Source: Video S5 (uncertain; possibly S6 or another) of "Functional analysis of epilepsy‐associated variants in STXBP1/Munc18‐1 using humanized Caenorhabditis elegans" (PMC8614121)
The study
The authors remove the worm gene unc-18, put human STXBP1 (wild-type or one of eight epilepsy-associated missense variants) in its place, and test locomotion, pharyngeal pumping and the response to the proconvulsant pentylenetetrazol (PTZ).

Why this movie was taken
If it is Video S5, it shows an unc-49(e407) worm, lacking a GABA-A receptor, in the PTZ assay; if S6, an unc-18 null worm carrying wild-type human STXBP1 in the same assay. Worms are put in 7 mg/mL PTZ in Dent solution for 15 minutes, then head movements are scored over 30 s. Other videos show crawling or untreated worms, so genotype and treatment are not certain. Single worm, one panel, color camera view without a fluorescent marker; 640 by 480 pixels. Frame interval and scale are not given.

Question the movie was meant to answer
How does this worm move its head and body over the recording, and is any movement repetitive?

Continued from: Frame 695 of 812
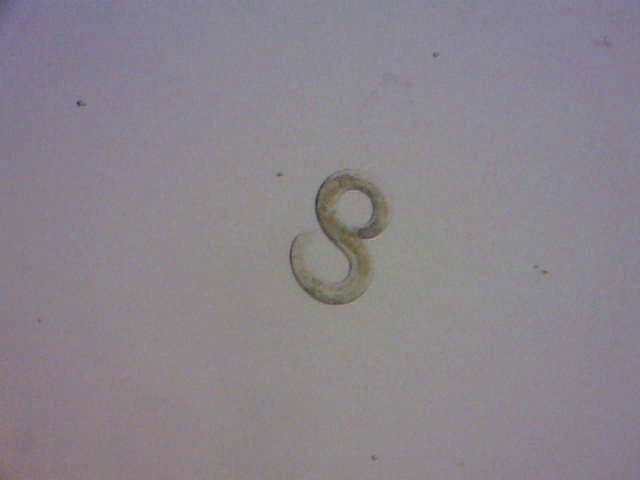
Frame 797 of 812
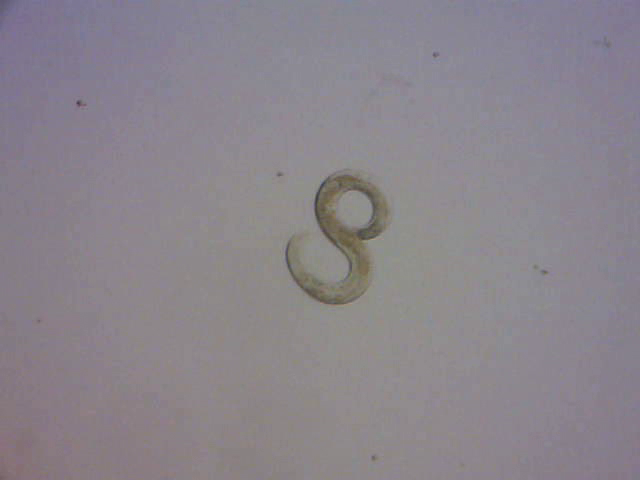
The worm's larger loop keeps opening, so the muscle bending the part near the pale end, tentatively the head, is probably still losing tone. Its outer side moves outward by about a further sixth of a body width, again in steps: one early shift that slows to a rest of more than a second, and another near the end of the interval, on a 30 s timing. There is no return stroke, and the side by the midbody, the smaller loop and nearby debris stay in place. This continuation strengthens the case for real opening over rocking. Weak outer-muscle shortening could also produce it. A sudden loss of all tone should let the springy body straighten much faster, so substantial tone probably remains.

If the movie spans about 30 s, the double bend has lasted over 29 s with no swimming wave or repetitive head movement. In other work, *unc-49* worms in 7 mg/mL PTZ show head-bobbing convulsions and wild-type worms do not (PMC6200019). If PTZ is present, this worm therefore fits a typical *unc-49* response less well. It does not exclude it, because in that study not every worm convulsed and longer exposure reduced convulsions through progressive paralysis.

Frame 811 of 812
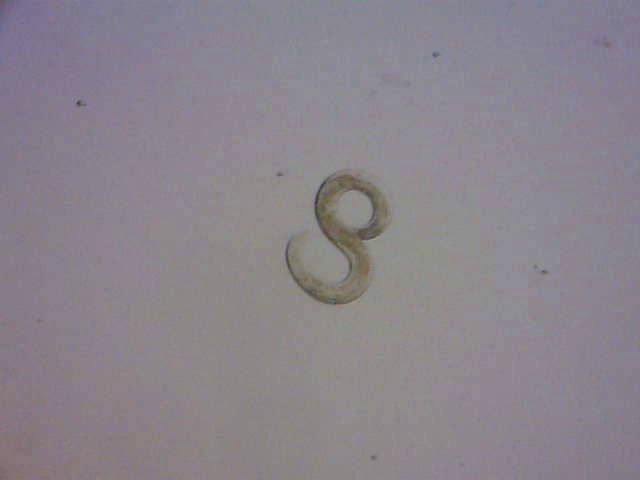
The worm holds its double bend to the end, and the larger loop stays as open as it was, through roughly 0.5 s if the movie spans 30 s. Because the opening has come in steps with pauses between them, this rest does not show that the loss of tone has ended. The pale end, tentatively the head, now appears separated from the midbody by a narrow gap. Contact between body parts is therefore unlikely to hold that loop, which favours remaining one-sided muscle tone, although contact with the dish could still help. The smaller loop's end still meets the midbody, so contact may help there.

Across the recording, the worm shows one slow out-and-back movement of the whole coil, small slow shifts near the pale end, and a stepwise local opening, but no travelling wave. In other work a head bob is scored as an extension and retraction of the pharyngeal region along the body axis (PMC6200019); neither end repeats such a movement here. This is near-immobility, not visible convulsion. Whether PTZ, a motor defect or another state silenced its rhythm remains unresolved, as does genotype.

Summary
*C. elegans* moves when cholinergic neurons contract body-wall muscle on one side and GABA neurons, through UNC-49, relax the other. Alternation of the sides passes bends along the body. Release of both transmitters depends on UNC-18 or its human counterpart STXBP1, and PTZ is thought to block GABA-A receptors.

This worm never visibly generated such a wave. It held two opposite bends throughout, probably by sustained one-sided muscle tone, since a relaxed body should spring toward straight in well under a second (PMC8560089). It was almost still until about frame 129. Between frames 129 and 195 (about 5–7 s if the movie spans 30 s) the smaller loop moved first and the rest followed, by almost half a body width at the smaller loop and under a fifth at the far side of the larger loop. The coil then turned back, and by about frame 290 the larger loop was near its start while the smaller loop stayed displaced and slightly wider. Between frames 299 and 541 the larger loop's pale side, tentatively the head end, moved out and in twice by about a tenth of a body width or less. From about frame 635 it opened in steps, by more than a quarter of a body width, leaving the pale end clear of the midbody by frame 811. Muscle near the pale end probably lost some tone, though weak outer-muscle shortening is possible.

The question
The worm barely moves its head or body, and no movement is repetitive. Its largest movement is one slow out-and-back shift of the coil (frames 129–290, about 6 s on the 30 s timing), which does not recur. The clearest change of shape is the one-way opening of the larger loop (compare frames 541 and 811). The two small out-and-in shifts before it are about 4 s apart and sideways. Neither end repeatedly extends and retracts along the body axis, the movement scored as a head bob in other work (PMC6200019); an oscillation of about one twenty-fifth of a body width, about once a second, would have been visible.

The movie answers the question well for the body and for any clear bobbing. The head is identified only tentatively, and a still smaller or single brief twitch could be missed. If PTZ is present, lack of bobbing fits *unc-49* less well than wild-type STXBP1, but a paralysed *unc-49* worm is possible, and the movie cannot establish genotype, treatment or cause.

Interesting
1. The worm seems frozen partway through a wave, with opposite sides shortened in two body regions (frames 1–811). Healthy swimmers typically form a shallower, C-shaped bend. Motor neurons or muscle may be locked in a persistent active state. Near-immobility is certain, this mechanism speculative. Calcium imaging in muscle and motor neurons, with and without PTZ, would test it.

2. The two loops loosen at different times. The smaller loop's inner space grows by about a fifth in area, mostly between frames 129 and 469, although its end stays against the midbody; the larger loop opens mainly after frame 635, in steps. Tone may fall regionally, or the body may stick to the dish and slip. I am fairly sure of the changes, unsure of their cause. Optogenetically silencing cholinergic neurons, or relaxing muscle directly, should show whether each loop springs open smoothly.

3. Stillness might be a reversible quiet state rather than motor failure. A healthy worm would rarely rest this soon in liquid, if the 15-minute timing applies, but loss of GABA or high cholinergic signalling increases such quiescence in other work (PMC2834598), so weakened inhibition could act this way. My confidence is low. Touching the worm, washing out PTZ and recording untreated siblings would separate arousable rest, drug effect and lasting motor defect.

